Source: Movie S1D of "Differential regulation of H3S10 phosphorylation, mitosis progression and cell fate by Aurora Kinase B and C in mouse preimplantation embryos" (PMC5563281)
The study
The authors raise or lower Aurora kinase B (AurkB) or C (AurkC) in part of the early mouse embryo by injecting mRNA or siRNA, and test what this does to mitosis and cell fate.

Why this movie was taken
It is one of a set comparing control, overexpression and knock-down embryos during the 2- to 4-cell division. One blastomere of a 2-cell embryo was injected with siRNA against AurkB plus Securin-mCherry and H2B-GFP mRNAs; the other was not injected. Red reports the amount of Securin protein, green marks the chromosomes of the injected blastomere and its daughters; grey is transmitted light. Single panel, widefield, 20x objective, one frame about every 15 min. The printed clock runs from 8100 to 21600 s; printed scale bar 100 µm.

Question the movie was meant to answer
With AurkB knocked down, how do Securin level and chromosomes change over time in the injected blastomere, and with what timing?

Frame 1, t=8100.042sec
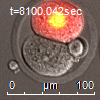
This is a 2-cell mouse embryo inside its zona pellucida, with two overlapping rounded bodies, probably polar bodies, lodged beside the cleft between the two blastomeres. Only the injected blastomere makes Securin-mCherry and H2B-GFP; its unlabelled sister serves as an internal reference.

Securin holds separase inactive, so cohesin keeps sister chromatids joined until APC/C-Cdc20 marks Securin for destruction. In most cells the spindle checkpoint delays this until kinetochores are properly attached; in 2-cell mouse embryos other work finds that Securin loss starts right at nuclear envelope breakdown, before the spindle is finished [PMC10965688]. AurkB, in the chromosomal passenger complex, destabilises faulty attachments, supports the checkpoint and later helps cytokinesis. Knocking it down (the likely treatment here) could shift when Securin falls, or let chromosomes separate with errors. AurkC, also present in these embryos, might compensate.

At this moment the injected blastomere has not entered anaphase: Securin is abundant throughout the cell, and H2B marks a single chromatin mass. That mass is broad, roughly 20 by 17 µm, and diffuse, which fits a G2 or early prophase nucleus better than a metaphase plate, although widefield blur prevents a firm call. Securin overlaps the chromatin, so it is not obviously excluded from the nuclear region. The sister is also undivided and shows a faint rounded outline with a compact, nucleolus-like body, so its nucleus is probably intact.

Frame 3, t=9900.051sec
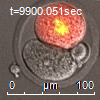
The injected blastomere has very probably entered mitosis, with its chromosomes condensing and being gathered by a forming spindle. The broad, rounded H2B mass becomes uneven by 9000 s, and by 9900 s it is about a quarter smaller in area, angular and elongated, with a lobe extending from one end. That is what prometaphase looks like once the nuclear envelope has broken down and microtubules start pulling on chromosomes, although the envelope itself is not visible here.

Securin remains high throughout the cell, lower by no more than about a tenth, and the chromatin is still one mass. Large-scale destruction by APC/C-Cdc20 has therefore not happened yet. Since 2-cell blastomeres are known to start destroying Securin as the envelope breaks down [PMC10965688], breakdown was probably very recent. The ragged outline could be ordinary congression in progress, or poor alignment from reduced AurkB; one time point cannot separate these.

The sister is probably still in interphase or early prophase, because its compact nucleolus-like body remains visible. The injected cell is therefore ahead of it.

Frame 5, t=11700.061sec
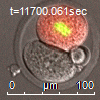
The injected blastomere has gathered its chromosomes into what is probably a metaphase plate, while its Securin begins to fall. The angular cluster rounds into a patchy oval by 10800 s, and by 11700 s H2B forms a straighter bar, roughly 20 µm long and 13 µm wide, lying oblique to the cleft. Opposing microtubule pulls on paired kinetochores would produce this, so the earlier lobe was probably unfinished congression. The bar is nevertheless thick: in the companion control movie the plate is about the same length but only 8 to 9 µm wide. Here the chromosomes could be loosely aligned, as weak attachment correction might cause, or the plate could simply be tilted toward the viewer; a few misaligned chromosomes would be lost in widefield blur.

Securin is already dimmer at 10800 s and is down by roughly a quarter at 11700 s across the whole cell, including over the chromatin, while H2B stays bright. APC/C-Cdc20 has probably begun destroying it, although bleaching could contribute a little. Enough remains to restrain separase, since the chromatin is still one mass.

The uninjected sister remains undivided, and its nucleolus-like body is still visible, so it has probably not yet broken down its nucleus.

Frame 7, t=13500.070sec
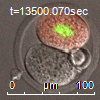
The injected blastomere is probably in metaphase while APC/C-Cdc20 clears its Securin, and the uninjected sister has now probably entered mitosis too. Securin drops at both 12600 and 13500 s across the whole cell, to about half its starting level, while H2B stays bright. The fall is mostly proteolysis rather than bleaching if illumination was alike across the set: in the companion control movie, a neighbouring embryo not yet losing Securin kept nearly steady brightness for about 2.75 h. Loss throughout the cytoplasm fits a diffusible substrate being ubiquitinated and sent to the proteasome.

The chromosomes nevertheless remain one oblique bar, about 21 by 13 µm, essentially unchanged since 11700 s. Enough Securin may remain to inhibit separase. The plate is still thick, which loose alignment or tilt could explain; its shape alone does not show an AurkB defect.

The sister's nucleolus-like body, visible up to 12600 s, is gone at 13500 s and its interior is evenly granular, which fits nuclear envelope breakdown. It has therefore started roughly an hour after the injected cell. The injected cell looks more oval, but neither blastomere has a cleavage furrow.

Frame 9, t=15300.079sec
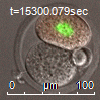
The injected blastomere keeps losing Securin but still has not visibly separated its chromosomes. Securin fades again at 14400 and 15300 s, throughout the cytoplasm, leaving roughly a quarter of the starting level, while H2B stays bright. The fall is steady rather than sudden, as expected if APC/C-Cdc20 works from early mitosis onward in this cell type. It is not in itself a sign of AurkB loss: in the companion control movie Securin also falls gradually, over nearly two hours, around an intact plate.

The chromosomes remain one oblique mass of nearly the same size, about 21 by 13 µm, with patchy brightness inside it. Anaphase normally takes minutes and would spread the chromatin, so sisters have not begun parting. The remaining Securin, including the extra supplied by injection, may still restrain separase. The mass stays thicker than the control plate, which could reflect loose alignment from weak attachment correction, or simply a tilted plate; one embryo of each kind cannot decide.

The sister shows no nuclear body and is probably in mitosis as well. Neither blastomere has a cleavage furrow.

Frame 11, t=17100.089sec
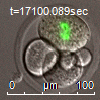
The uninjected sister has divided, or is finishing cytokinesis, while the injected blastomere remains one cell. The sister is still whole at 16200 s; by 17100 s an actomyosin ring has probably cleaved it into two overlapping daughters, and the two polar-body-like structures now lie apart. Its nucleolus-like body vanished between 12600 and 13500 s, so its mitosis took about 1 to 1.25 h, matching the 60 to 80 min known for this division [PMC5575289].

In the injected cell, Securin falls further at 16200 s and is close to the level of the unlabelled sister by 17100 s, after almost 2 h of decline. H2B stays a broad oblique mass at 16200 s, then becomes a narrower bar, about 22 by 12 µm, turned by roughly 60° and with denser ends. The spindle may have rotated, or the sister's division may have rolled the whole cell and shown the plate closer to edge-on; no two clear chromosome sets are visible.

With little Securin left, separase should be nearly free. The injected cell began mitosis first yet finishes later, so its mitosis is longer than the sister's. AurkB loss need not explain this: the injected control blastomere also takes well over 2 h, so injected Securin or imaging stress is at least as likely.

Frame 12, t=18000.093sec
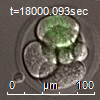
The injected blastomere has probably gone through anaphase and cytokinesis within these 15 minutes, although chromosome separation itself was not captured. Its visible profile shrinks from about 59 to 48 µm across and rounds up, and an internal arc now crosses it, as if one daughter lies partly over the other. The compact H2B bar is replaced by a weak haze spreading over this cell and its neighbours, yet the total H2B signal is unchanged within a few percent. The chromatin has therefore been carried out of the focal plane rather than lost. A whole-cell roll or focus shift could also blur it, so division still needs confirmation.

Securin has reached the level of the unlabelled cells. Division at this point would fit separase being released once Securin was nearly gone. The metaphase of about 1.5 to 2 h would then be no arrest, and it is no longer than in the companion control movie, where the plate also held for about 2 h before anaphase. Whether segregation was accurate, the step most sensitive to AurkB loss, cannot be judged here. The sister's two daughters persist, now reshaped and repositioned.

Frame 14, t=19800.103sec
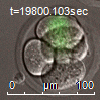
The injected blastomere has very probably finished dividing, and its two daughters are now settling against each other. The internal arc persists through 18900 s and by 19800 s crosses nearly the whole profile, meeting a corner in the outline. A lasting boundary fits two overlapping daughters better than the roll or focus shift left open earlier. Their combined profile also widens from about 48 to 54 µm, probably as cortical tension relaxes after mitosis and the cells adhere and flatten.

H2B gathers within the pair: by 19800 s the haze has two centres about 20 µm apart, one on each side of the arc, while the total signal does not rise. Each daughter therefore probably holds chromatin, rebuilding into a nucleus outside the focal plane. Blur still hides nuclear outlines, so lagging chromosomes or micronuclei from reduced AurkB cannot be ruled out.

Securin shows no recovery. In other cells APC/C-Cdh1 keeps it low after mitotic exit, though depleted mRNA could contribute. The sister's daughters stay undivided, with small rounded bodies squeezed between cells.

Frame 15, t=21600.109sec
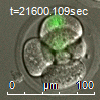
The injected blastomere's two daughters now each probably hold their own nucleus, which is the best evidence yet that it divided. The H2B haze has resolved into two masses about 27 µm apart, one on each side of the boundary: a bright one roughly 20 µm across and a dimmer, more diffuse one. These broad masses fit chromosomes decondensing inside re-formed nuclear envelopes. Summed over each half of the pair, H2B is similar, within about a tenth, so the brightness difference mostly reflects focal depth and gives no sign of grossly unequal inheritance. Single missegregated chromosomes or micronuclei could not be seen.

The pair has narrowed again to about 49 µm, so its earlier widening was probably rearrangement rather than lasting post-mitotic flattening.

Securin still shows no recovery. The embryo thus ends with four main cells: Securin fell over almost 2 h, then the injected cell divided shortly after its sister. Reduced AurkB did not visibly block division, and the injected control embryo takes about as long; with one embryo of each kind and no proof of knockdown, subtler effects on timing and accuracy stay open.

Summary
In the injected blastomere of this 2-cell embryo, Securin holds separase inactive until APC/C-Cdc20 destroys it, allowing sister chromatids to part. AurkB normally corrects faulty kinetochore attachments and supports the checkpoint that restrains APC/C, although that checkpoint is weak in 2-cell mouse embryos, where Securin loss starts at nuclear envelope breakdown [PMC10965688]. At 8100 s Securin is abundant and the chromatin is a broad mass; by 9900 s the chromosomes are an angular cluster, probably in prometaphase. By 11700 s they form a probable, thick metaphase plate and Securin is down by about a quarter. It is near half at 13500 s, a quarter at 15300 s and almost gone at 17100 s, while H2B stays one mass of steady size that narrows and turns only at 17100 s. The uninjected sister loses its nucleolus-like body between 12600 and 13500 s, probably entering mitosis, and divides between 16200 and 17100 s. The injected cell probably divides between 17100 and 18000 s, when an internal boundary appears and the chromatin leaves focus without loss of total signal. By 19800 s H2B has two centres, and by 21600 s two masses lie on opposite sides of that boundary, probably re-formed nuclei. Securin shows no recovery.

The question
The movie answers this partly. It shows the order of events well: Securin falls steadily over almost 2 h from about 10000 s to 17100 s while chromosomes stay together, and separation probably follows between 17100 and 18000 s. Anaphase itself was not captured, and segregation accuracy cannot be judged at this resolution. Bleaching is probably minor, since in the companion control movie a neighbouring embryo not yet losing Securin stayed nearly steady for about 2.75 h, if illumination was alike. That control movie shows a similar gradual fall around a plate held for about 2 h, so no clear change in timing appears here. With one embryo of each kind, an inferred treatment and no proof of knockdown, a smaller effect of AurkB loss stays open.

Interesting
1. The injected cell begins mitosis about an hour before its sister yet divides later: roughly 2 to 2.5 h against 1 to 1.25 h, where 60 to 80 min is normal [PMC5575289]. The injected control blastomere is also slow, so injected Securin prolonging separase inhibition, or imaging stress, is likelier than AurkB loss. Confidence is moderate for the difference, low for its cause. Test with a Securin dose series, a separase sensor, one-minute imaging and H2B-only controls.

2. The chromosome mass is about 13 µm wide through most of metaphase, against 8 to 9 µm in the control embryo. This could mean loose alignment from weak attachment correction, but a tilted plate is as likely, and the companion AurkC-overexpression embryo also has a wide mass. Confidence is high for the width seen, low for its meaning. Test with confocal stacks, kinetochore and spindle labels, and many embryos per group.

3. The two H2B masses differ in brightness at 21600 s, but their summed signals are similar, so focal depth is the likely reason and gross unequal inheritance is not supported. Confidence is moderate; small errors remain invisible. Test with confocal stacks, total H2B per nucleus or single-cell sequencing.

4. The small rounded bodies between the cells are probably mostly the two overlapping polar-body-like structures seen beside the cleft from the start, which lie apart by 17100 s. Some later profiles may be cell overlaps or fragments. Confidence is low about origin. Test with membrane labelling, DNA staining and 3D lineage tracking.

